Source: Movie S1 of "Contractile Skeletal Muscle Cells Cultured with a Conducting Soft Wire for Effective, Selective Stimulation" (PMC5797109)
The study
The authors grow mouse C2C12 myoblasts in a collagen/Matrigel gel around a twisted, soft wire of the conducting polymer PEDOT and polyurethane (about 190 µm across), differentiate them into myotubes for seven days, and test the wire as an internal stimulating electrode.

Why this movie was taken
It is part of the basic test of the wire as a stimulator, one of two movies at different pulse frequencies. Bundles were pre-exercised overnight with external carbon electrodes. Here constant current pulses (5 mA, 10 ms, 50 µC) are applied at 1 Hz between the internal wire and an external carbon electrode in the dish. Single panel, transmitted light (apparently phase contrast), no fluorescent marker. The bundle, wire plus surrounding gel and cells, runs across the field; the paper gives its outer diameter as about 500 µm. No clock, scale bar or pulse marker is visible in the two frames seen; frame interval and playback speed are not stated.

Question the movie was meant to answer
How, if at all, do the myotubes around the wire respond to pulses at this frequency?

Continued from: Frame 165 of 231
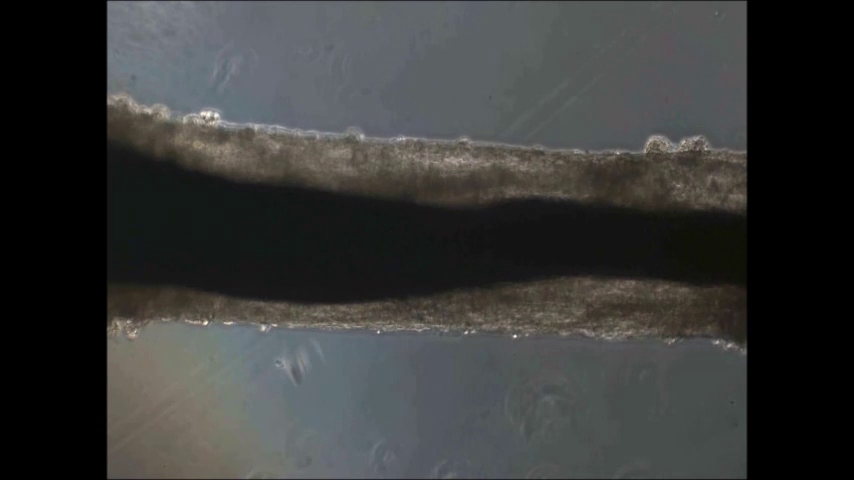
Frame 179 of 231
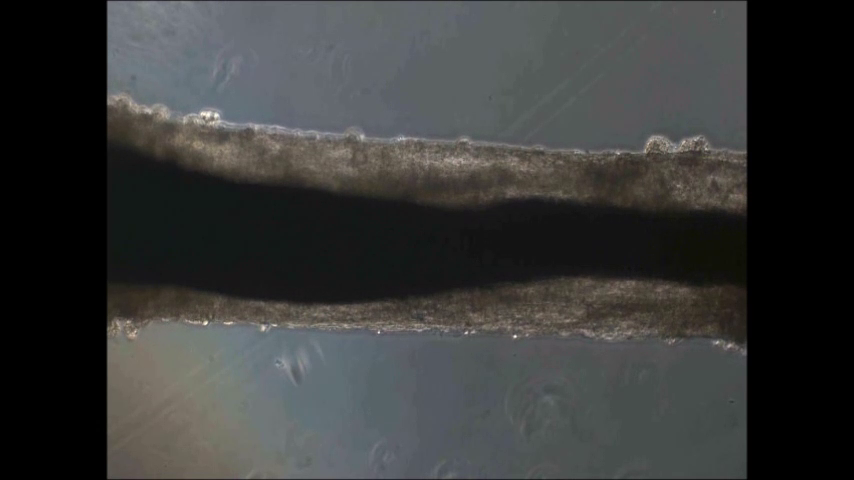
The muscle sleeve rests after its fifth twitch. From frame 165 to 179 the attached cell clusters, the bump on the thicker margin, the lengthwise streaks and the border with the wire all hold their places, with no after-contraction or slow creep. The myotubes have probably cleared their calcium and are waiting, excitable, for the next pulse.

The pause also says a little about how the cells tolerate the electrode. Pulses of 50 µC can, on some electrodes, split water or shift pH enough to injure nearby cells, and injured muscle fibres that take up calcium tend to go into lasting contracture. I see no gas bubbles, no sustained shortening and no tissue pulling away from the wire, so there is no gross damage after five twitches, though a few seconds is too short to judge subtler harm, and cells over or under the wire are hidden.

The twitch predicted for frames 185 to 189 is not yet due.

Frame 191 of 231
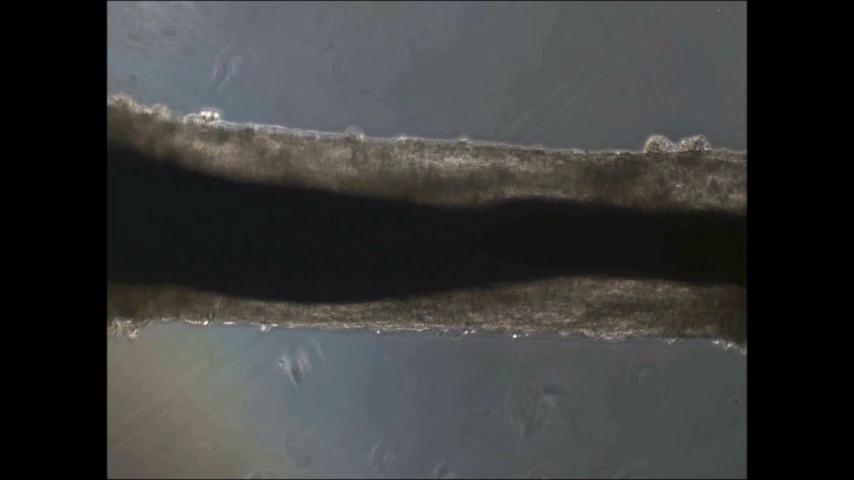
The muscle sleeve twitches a sixth time, again close to the predicted window. It is almost at rest at frame 187, displaced at 189 and 190, and more than four fifths back by 191. Along the thicker margin, the bump and the tissue beyond it draw toward the neighbouring cluster, which moves slightly toward them. Specks along the thinner margin again close up a little, by under 1%.

The shortening caught here is about 2%, against about 3% in most earlier twitches, and the sideways shift is about three fifths of the fifth. The third twitch looked reduced in the same way before a full-sized fourth. The picture changes only every two to four frames, so it can catch a twitch on its way up or down and miss the peak; I do not read this as fatigue.

No beat has been skipped since the first numbered twitch. Myotubes held close to threshold would tend to miss some pulses, so enough of them are probably driven well above it each time, with calcium stores refilled between pulses, though individual dropouts would be hidden in the summed pull. A pulse-driven movement of the wire would be just as regular. The next movement is due around frames 213 to 217.

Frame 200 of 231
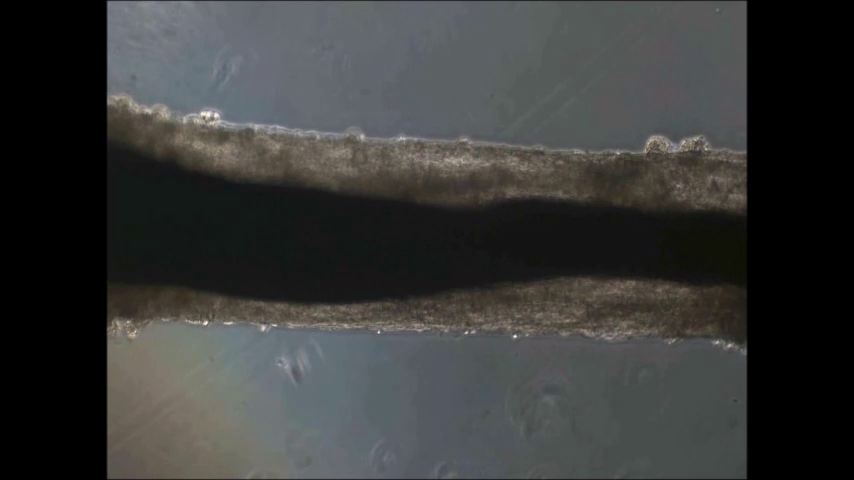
The muscle sleeve completes its recovery from the sixth twitch and rests. A small displacement, under a fifth of that recorded at frame 189, lasts through 194 and is gone by 195. The attached clusters, the bump on the thicker margin and the wire border then hold still through frame 200, with no rebound, second pull or lasting shortening. The myotubes have probably taken their calcium back up and let their cross-bridges detach.

Counting the tail, each visible twitch fills about 5 to 9 frames of the roughly 27-frame cycle, so the tissue spends most of each second relaxed. If these are muscle twitches, that explains why the force does not add up at this rate. At the assumed frame rate, pulses would probably have to come at about 3 to 6 Hz or faster before one contraction ran into the next. This movie cannot test that, and a quiet pause does not exclude wire-driven movement.

The next twitch, due around frames 213 to 217, has not arrived.

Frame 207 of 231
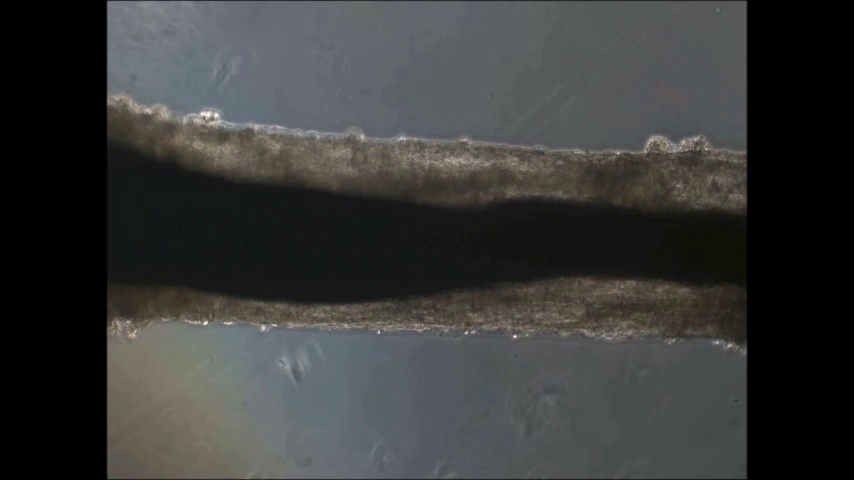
The muscle sleeve stays at rest after its sixth twitch. From frame 200 to 207 the attached cell clusters, the bump on the thicker margin, the specks along the thinner margin and the border with the wire all hold their places, and the remaining texture changes are no larger than flicker.

The myotubes have now been visibly still since about frame 195, roughly 0.4 to 0.5 s at the assumed frame rate. The sixth twitch, which looked smaller when caught at frame 189, has left no residual shortening and no early extra beat, so there is still no sign of overloaded calcium stores or of hyperexcitable membranes, either of which could trigger unpaced contractions. Weak activity behind the opaque wire would be hidden, and the pause does not separate muscle force from wire-driven bending. The movement predicted for frames 213 to 217 is not yet due.

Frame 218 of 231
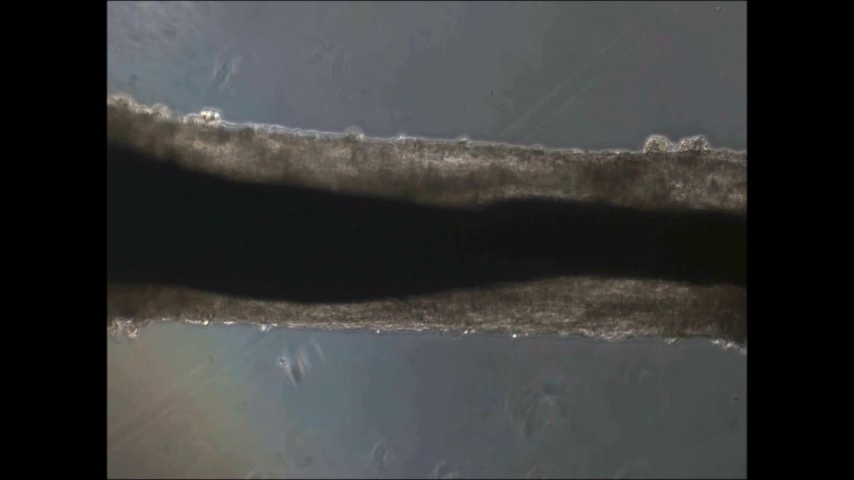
The muscle sleeve twitches a seventh time, on schedule. It is at rest at frame 214, displaced toward the thicker side from 215 to 217, and about four fifths recovered at 218.

The bump on the thicker margin draws toward its neighbouring cluster by about 3% again. The smaller sixth twitch was therefore probably caught partway through rather than weakened by fatigue, and myotubes seem to release and reclaim similar amounts of calcium each time.

The two sides can be compared in a useful way. The specks on the thinner margin move sideways with the wire and also come together, by about 1.2% between the part near one end and the middle of the field. If the wire simply bent about its centre, that side should lengthen while the other shortens. Shortening on both sides, greater on the thicker one, fits myotubes adding an axial pull all round the wire, stronger where tissue is thicker. This shifts the balance toward muscle force, though a roll or a wire that shortens as it bends remains possible.

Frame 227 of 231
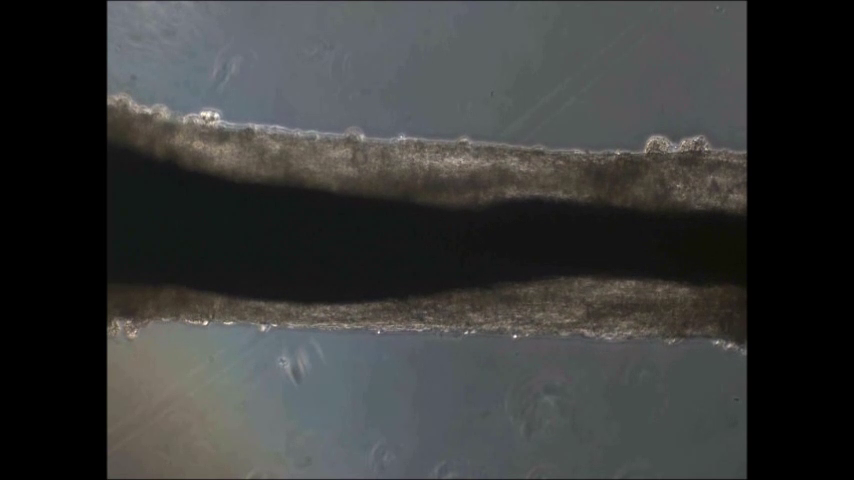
The muscle sleeve finishes relaxing from its seventh twitch and rests. The shift left at frame 218 is nearly gone by 220, and the surface clusters, the thick margin's bump and the wire border then hold still through 227. The myotubes have probably reclaimed their calcium, with no after-contraction and no sleeve shortening carried over from one beat to the next.

The next twitch, due around frames 240 to 244, would fall after the movie ends. The record therefore stands at the seven numbered twitches about 27 frames apart, an eighth movement before them at frames 24 to 29 that fits the same rhythm, and a small one at frames 5 to 9 that does not. One twitch per pulse is the most likely reading, although no pulse marker confirms the match. Shortening on both margins favours muscle force over simple bending of the wire but does not settle it. Pulsing a cell-free wire in gel, or blocking myosin with blebbistatin, would test this directly: movement that persisted would point to the wire.

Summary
C2C12 myotubes form a gel-bound sleeve around the conducting wire. A pulse that depolarises them should release calcium through RyR1 and drive a twitch, and SERCA uptake then allows relaxation. Neither voltage nor calcium is visible here.

The bundle jerks toward the side where the sleeve is thicker over most of its length, and recovers, with starts at frames 53, 79, 106, 134, 160, 189 and 215. Each sideways shift reaches roughly 4 to 9 µm over most of the field, on the bundle's own scale, and lasts about 5 to 9 frames including its tail. The mean spacing of 27 frames is near one second if playback is real time at 25 to 30 frames per second. A displacement at frames 24 to 29 has the same pattern and rhythm, making eight. A smaller one at frames 5 to 9, about a quarter of full size, also has the pattern but comes too early for the rhythm.

During each numbered twitch tissue from the two ends of the field slides together: about 2 to 3% between two landmarks on the thicker margin and 0.7 to 1.2% along the thinner one. Between twitches the sleeve returns to the same place, without fatigue or summation. The myotubes probably fire together, while the gel and soft wire help restore their shape.

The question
The myotubes probably respond with one brief, separate twitch per pulse and relax fully before the next, as expected at 1 Hz. Displacement is visible at frames 28, 53, 80, 108, 135, 161, 189 and 216, and rest at 20, 50, 101, 128, 154, 179, 207 and 227.

Shortening on both margins is hard to get from a wire that merely bends, so it favours muscle force. The study's other movies agree. At 20 Hz (S2) the tissue also draws together but holds its displacement for about 60 frames before relaxing, as a fused contraction would. In the Fluo-4 movie (S3, weaker 1 Hz pulses) the bundle's signal rises by roughly a tenth with each movement and falls again, so calcium release accompanies the motion. In other C2C12 cultures 1 Hz pulses likewise give contractions synchronised with the pulses [PMC3534077]. No pulse marker, confirmed frame rate, unstimulated record or cell-free wire is available, so matching to pulses and exclusion of wire movement remain inferential.

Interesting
1. Shortening is uneven along the thick margin. Nearly all of it lies between one cell cluster and the neighbouring bump, and tissue beyond slides along with almost no further shortening. Stronger fibres, local recruitment or softer gel could explain it. Confidence is moderate. Strain mapping with embedded beads, then sarcomeric actinin staining, would test it.

2. The bundle shortens and moves sideways at once, toward the thicker sleeve, so uneven tissue may turn axial pull into bending. Toward one end, however, the two sides are about equally thick and still move the same way, so the stretch of wire there may simply be carried. Confidence is moderate to low. Compare symmetric and deliberately off-centre sleeves, with blebbistatin and cell-free wires as controls.

3. The twitches at frames 24, 106 and 189 look only half to three fifths as large as their neighbours, which return to full size. The picture changes only every two to four frames, and the first two begin with a smeared image, so the camera probably missed the peaks; varying recruitment is a weaker alternative. The small early movement at frames 5 to 9 could be a partly missed twitch, a spontaneous one, or distorted by the file's coarse first frames. Confidence is moderate for sampling and low for the early event. High-speed uncompressed video with a pulse marker and a calcium reporter, from the first pulse, would decide.

